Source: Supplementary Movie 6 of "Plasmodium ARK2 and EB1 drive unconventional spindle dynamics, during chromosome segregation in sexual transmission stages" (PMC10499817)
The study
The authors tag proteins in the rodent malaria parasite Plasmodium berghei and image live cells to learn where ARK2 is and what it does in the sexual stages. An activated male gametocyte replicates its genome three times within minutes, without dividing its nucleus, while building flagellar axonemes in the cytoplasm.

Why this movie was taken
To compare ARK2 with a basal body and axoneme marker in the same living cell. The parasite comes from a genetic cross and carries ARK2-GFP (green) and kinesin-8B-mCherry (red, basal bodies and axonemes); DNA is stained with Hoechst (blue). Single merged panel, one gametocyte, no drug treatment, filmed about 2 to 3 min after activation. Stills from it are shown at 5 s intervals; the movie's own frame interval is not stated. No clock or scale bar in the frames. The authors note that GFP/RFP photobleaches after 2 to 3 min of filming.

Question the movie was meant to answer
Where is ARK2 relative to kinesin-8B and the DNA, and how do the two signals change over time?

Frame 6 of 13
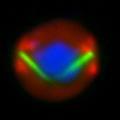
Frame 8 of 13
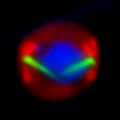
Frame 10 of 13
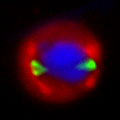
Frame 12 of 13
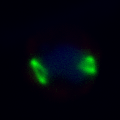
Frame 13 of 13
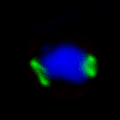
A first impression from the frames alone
The old half-spindle may be converted directly into the new spindle rather than fully dismantled. Seen: at frame 10 the leading ARK2 signal is a hollow triangle, with two outer foci whose edges converge on an inner apex where the old arm pointed. The apex then becomes a bowed inner strand that weakens and flattens towards the outer rod by frames 12-13. The later pole passes through a similar shape, with two foci and a broad inner face. Inference: microtubules of the old half-spindle, possibly still holding kinetochores, may become connected to both daughter poles, so that the remnant is carried into the middle of the next spindle. This would let rounds follow within seconds without detaching chromosomes. The alternative is a separate new spindle forming outside a disappearing remnant.

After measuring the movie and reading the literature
Old spindle arm may linger beside new spindle
In one malaria parasite making sperm-like cells, both poles of the first division spindle form two spots with signal still reaching inward, as if the next spindle starts before the old one has gone; whether old fibres are reused was not tested, and several measurements fit a fading leftover equally well.

The deciding test could not be run: nothing here shows tubulin and kinetochores together at this stage, and the one link test available came out mostly against conversion. What follows is one cell with two poles.

A male gametocyte runs three mitoses in minutes within one nucleus. The question is what becomes of the half-spindle at each pole when the next spindle is made there.

The described shape is partly real. Both poles form two ARK2 foci with signal reaching inward. At the leading pole the foci part from 8 to 19 px while the inward extent falls from 10.5 to 6.5 px. The hollow is not secure at frame 10, as first described, but at frame 11 an inner strand stands 4 SD above the valley. The second pole is a filled wedge, so the hollow is seen at 1 of 2 poles.

Do old fibres become the new spindle? Some evidence leans that way: one focus stays while the other moves off, and the apex shifts toward the middle. More leans against. A link from strand to second focus appears in only 1 of 3 frames, weakly. The strand stays about 5 px inward and fades while the outer rod gains (ratio 0.60 to 1.24), ending as a spur on the stationary focus. Its direction does not track the old arm's.

Other movies give limited help. In Movie 5, NDC80 is inward of ARK2 in 16 of 16 pole-frames from one cell, consistent with kinetochores on the inner side, but spread across the axis rather than at an apex. ARK2 there is compact at both poles, and Movie 7 ends with four compact foci. EB1 in Movie 11 keeps an inward arm while side branches appear. The triangle repeats in 0 of 5 movies.

I conclude that old and new structures probably overlap in this cell (about 65%), more likely as a new spindle beside a fading remnant (40%) than by conversion (25%). A tilted sheet of new spindle remains open (20%), since this is a single projection. Mechanism is untested.

The source paper describes collapse to points and re-extension; its Fig 2F stills seem to stop at frame 10. Maintained kinetochore attachment was already suggested in PMC10199041, and progressive partitioning in PMC13439184. What is left as new is the live shape, once. Volumetric imaging would decide: conversion predicts a kinetochore-bearing strand joined to both foci; replacement predicts a strand tied to one focus that vanishes.

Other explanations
1. Separate new spindle outside a fading remnant (about 40%, now the leading single reading). For: outer/inner ratio 0.60 to 1.24; strand fades nearly in place; spur on one focus at frame 13. Against: frame 11 hints at a link to both foci (1.8 SD) and overall inward extent falls.
2. Conversion of the old half-spindle (about 25%). For: apex moves toward the middle and extent flattens. Against: as above.
3. Two bundles or an umbrella-shaped sheet of the new spindle seen tilted, no old microtubules (about 20%). For: umbrella-like hemispindles by expansion microscopy (PMC10199041); EB1 shows two strands on whole spindles in Movie 11 frames 1-2; the inner edge's direction does not track the old arm. Against: inward signal is present as the old arm shortens at both poles.
4. ARK2 on kinetochores or nucleoplasm rather than microtubules (about 10%). For: NDC80 inward. Against: ARK2 follows spindle tubulin by STED and expansion (Fig 2G,H), though not at this stage.
5. Display or noise artefact (about 5%). The hollow is insecure at frame 10 but well above noise at frame 11.

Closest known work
Nearest: PMC10199041 (opened, passages), P. yoelii EB1. Suggests the first hemispindle's kinetochore attachment is maintained throughout endomitosis; reports lateral kinetochore attachment throughout. Same: kinetochores not released between rounds. Differs: no live intermediate with daughter poles flanking an old arm in passages read.
PMC13439184 (opened, passages), ARK1, 2026: spindle and kinetochore volume fall between rounds with MTOC subdivision; favours 'progressive partitioning' over simple duplication-elongation-split cycles. Same: material shared among later spindles. Differs: 3D reconstructions, no such intermediate in passages read.
PMC7340582 (opened, passages): NDC80 halves become short rods that contract to foci, then repeat; fits the compact poles of Movies 5 and 7 better than a triangle.
PMC8789139 (opened, passages): basal bodies stay attached to intranuclear bodies through three rounds.
PMC12092005 (opened, passages): kinetochores clustered linearly, 'redistributing only during successive spindle duplication'.
PMC11414920 (opened, keyword passages): nothing matching.
Left as new: only the live shape, two separating foci with a remnant strand inward, in one cell.

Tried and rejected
Searched Movies 1, 4, 5, 7 and 11 for the triangle: 0 of 5. Absolute green sums as a dismantling curve: rejected, frames rescaled. Simple channel shift in Movie 5: rejected, offset inward at both poles in 16 of 16, though some values are under 1 px and channels are clipped. Frame 10 hollow: rejected, dip about 1 SD. Inner edge as continuation of the old arm by angle: not upheld, 15 degrees at frame 9, then 23, 39, 43, 33. Strand folding onto the rod: only slight, 5.5 to 5.0 px. Red signal to place basal bodies against foci: uninformative. My first version gave 35% to conversion and said the edge kept the old arm's direction; both withdrawn.

